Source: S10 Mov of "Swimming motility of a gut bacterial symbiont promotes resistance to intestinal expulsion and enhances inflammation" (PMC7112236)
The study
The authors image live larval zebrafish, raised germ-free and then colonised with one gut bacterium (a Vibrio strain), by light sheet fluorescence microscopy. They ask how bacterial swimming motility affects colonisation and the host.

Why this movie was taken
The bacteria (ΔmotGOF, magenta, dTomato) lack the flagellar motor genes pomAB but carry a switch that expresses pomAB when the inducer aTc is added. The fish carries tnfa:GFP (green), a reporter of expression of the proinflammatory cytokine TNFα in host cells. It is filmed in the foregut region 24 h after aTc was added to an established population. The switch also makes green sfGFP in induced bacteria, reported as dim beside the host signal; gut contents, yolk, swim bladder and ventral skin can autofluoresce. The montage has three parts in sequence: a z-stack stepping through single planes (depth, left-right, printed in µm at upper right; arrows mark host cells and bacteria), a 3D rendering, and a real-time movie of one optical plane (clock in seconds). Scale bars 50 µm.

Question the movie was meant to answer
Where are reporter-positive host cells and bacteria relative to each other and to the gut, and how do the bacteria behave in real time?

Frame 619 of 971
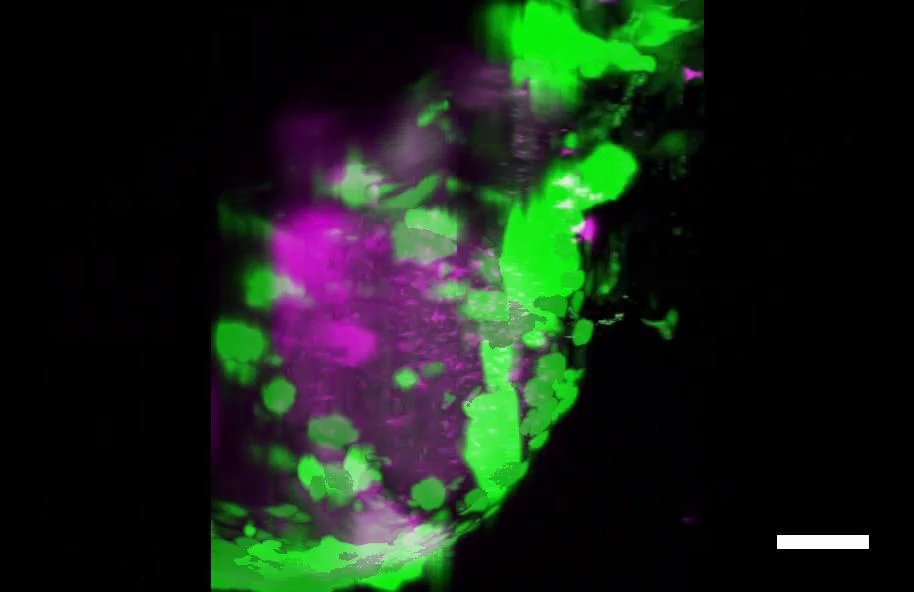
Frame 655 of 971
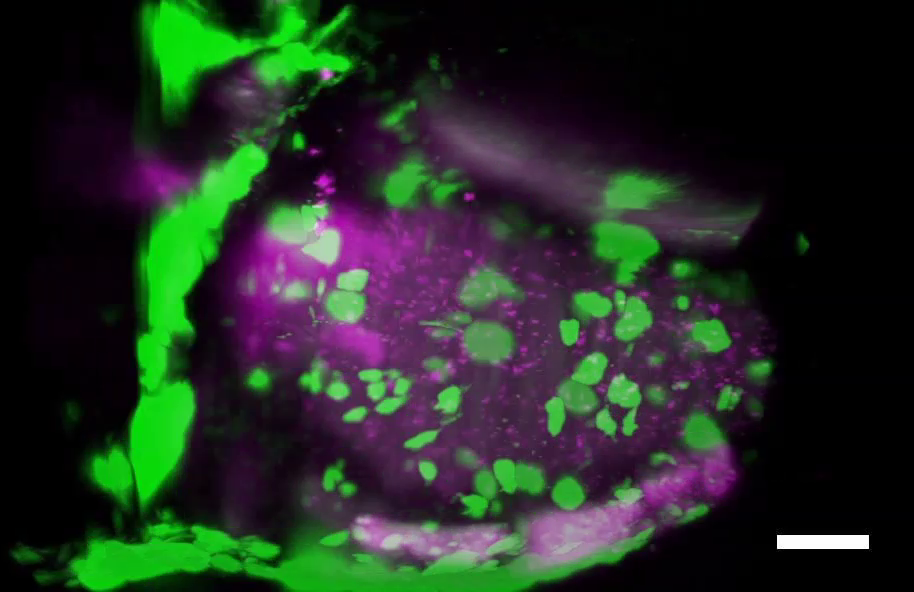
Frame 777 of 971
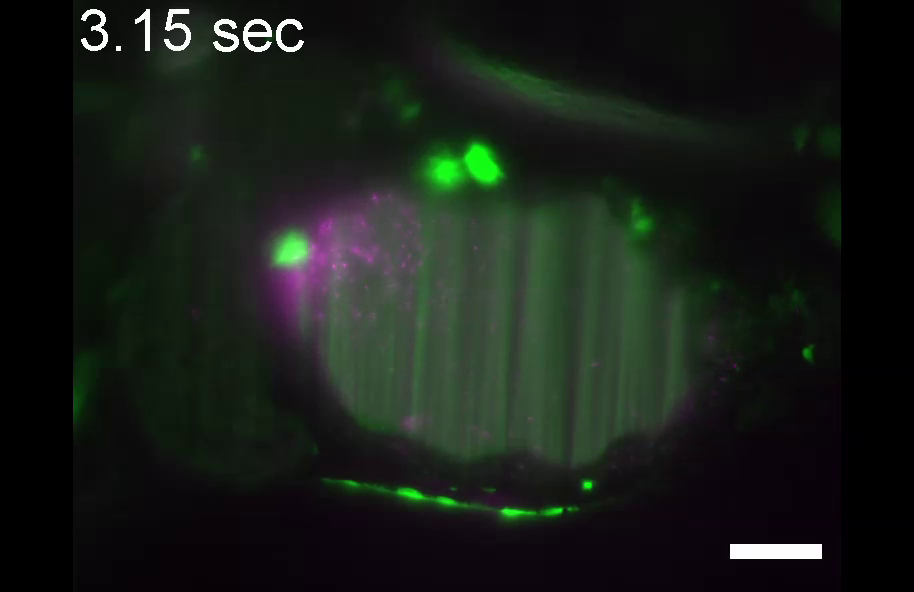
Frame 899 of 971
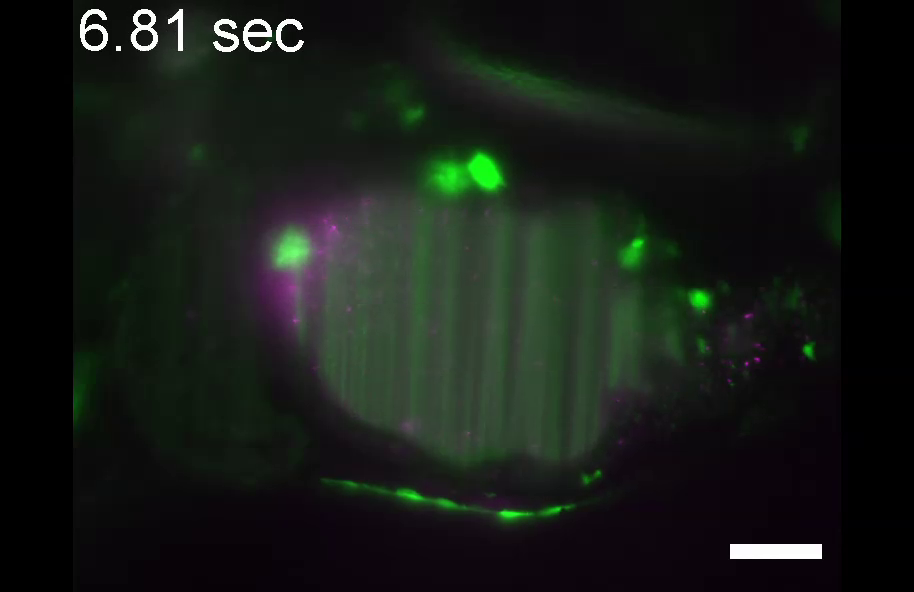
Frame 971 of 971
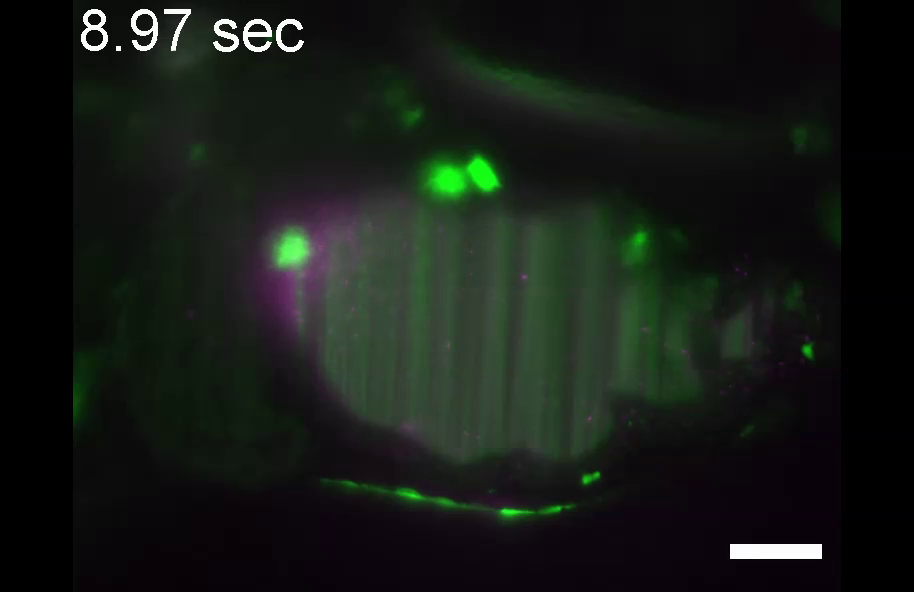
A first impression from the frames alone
The resolved swimming crowd empties from the plane within about 6 s while the adjacent dTomato haze persists. Many bright puncta fill this pocket at 0.63-2.31 s and only a few remain by about 7-8 s, while the smooth haze ventral to the host cell stays bright. Bleaching is therefore an unlikely main cause. The swimmers could have dispersed collectively, been displaced by gut flow, or left focus with the tissue. The posterior edge partly returns by 8.97 s but the bacteria do not, which weakly favours a real redistribution. If so, swimmers form short-lived swarms near the host wall rather than a steady pool.

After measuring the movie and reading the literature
Swimming bacteria thin out of one optical slice
In one nine-second, single-slice movie of one larval fish gut, about 85% of the countable swimming bacteria beside an immune-reporter cell fade from view while a blurry glow next to them stays constant, and the cause (movement out of the slice, bleaching or real dispersal) cannot be told from this movie.

What cannot be settled comes first. This is one nine-second plane in one fish (1 of 1 clip; 0 of 3 other real-time movies show a comparable loss). No 3D series, dark interval or bleaching rate exists for it, and the one direct test of a depth shift did not support it (weak).

At the front of the gut, a cloud of swimming Vibrio sits beside a tnfa-positive host cell. Countable puncta fall from 36.5 to 5.5 per frame (63-90% depending on threshold and box), mean red signal decays with a time constant of 2.8 s, and the neighbouring haze does not change. So the first reader's observation holds, except that the decline begins almost with the recording.

The loss is not confined to the pocket. Puncta also disappear from the mid-dorsal and right lumen, while bright ones appear late in the posterior folds. Host cells pass in and out of focus, and the posterior lumen retracts. In the z-stack of the same fish, the pocket count changes several-fold over 10-20 µm of depth, and a dense red mass lies deeper. A crowd that withdraws toward the anterior wall while the blurred glow persists would fit a pool whose resolved part left the slice. That cause is inferred. Against it, about a third of the loss precedes lumen retraction, and one dorsal cell refocuses without the crowd returning.

The haze does not exclude bleaching, as the first reader argued, because out-of-plane cells receive less light and are replaced. Other movies at the same stated 5 mW and 30 ms lose only about 9-25% of signal, the same strain in S6 keeps most spots, and a few cells here stay as bright as at the start until 4-5 s. But wild type in S1 loses 36% of its spots with the same early bias, and an onset-locked exponential is a warning sign. Bleaching remains a serious rival at about 30%.

The proposed biology, short-lived swarms instead of a steady pool, is untested and unlikely. The wild-type fish in S3 holds a bright foregut mass for hours, although that is another strain and time scale. The nearest paper opened, PMC4961409, found motile Vibrio barely disturbed by contractions. The source text read and Fig 7 contain no seconds-scale count; Fig 5 was not opened. What remains new is a description of one event. Fast volumetric imaging with dark intervals would decide it.

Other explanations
(1) Bleaching or another light-locked loss, about 30%. For: fastest from the first frames, exponential; three of three lumen regions with countable swimmers fall; newly arriving posterior cells are bright; wild type in S1 also has a front-loaded fall; green lumen signal falls about 18% (79 to 65). The persistent haze does not exclude it, since blurred out-of-plane cells get less light and are replenished (inference). Against: at the stated 5 mW, 30 ms lit unsaturated signal falls only 9-15% in S1 che, S1 wild type and S5, and five static spots in che lose 24%; at 4-5 s a few cells are as bright as at the start (threshold 50: 1.4 versus 1.6 per frame); swimmers at about 34 um/s (PMC13229379) should cross a thin sheet fast (inference). Not measured in this movie. (2) Collective dispersal of a short-lived swarm, about 15%. For: front withdraws, no recovery in 9 s. Against: no matching rise elsewhere in the main lumen; n = 1; stable foregut mass over hours in the 1 wild-type fish of S3 (different strain and time scale); deep pool in the same fish. (3) Wash-out by gut flow, about 10%. For: tissue moves, posterior puncta rise later. Against: loss starts first and the front retreats anteriorly; PMC4961409 reports planktonic Vibrio nearly unaffected by contractions.

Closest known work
Nearest: PMC4961409 (opened in passages): same Vibrio genus, larval bulb, single optical section; motile planktonic cells keep their overall distribution through contractions at 1 s intervals. What is left as new is only a description: one resolved crowd leaving one plane with a 2.8 s time constant, cause unknown. PMC7112236 (source): stable foregut mass; no seconds-scale density. PMC13229379 (opened in passages): zebrafish Vibrio, light sheet, 34 um/s; no crowd turnover in the passages read. PMC13079933 (opened in passages): blue light speeds V. cholerae AJ10 in vitro; another species, only a lead. PMC11708011 (abstract only): Vibrio T6SS increases gut contractions.

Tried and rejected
Repeated or spliced frames: none found. Red and green filmed at unrelated times: rejected, r 0.92 with about 0.3 s lag. Pure uniform dimming or pure loss of cells: a threshold ladder fits neither alone (late/early 0.37 at threshold 4, 0.10 at 20), so fading, defocus or overlap contribute beside number. Static spots as a bleaching reference: 0 usable in S5 and in mot, 5 in che, and that loss came mostly in the first 2.4 s. First depth-matching attempt returned nothing; the coarser one is weak and gave no support for a whole-field shift.

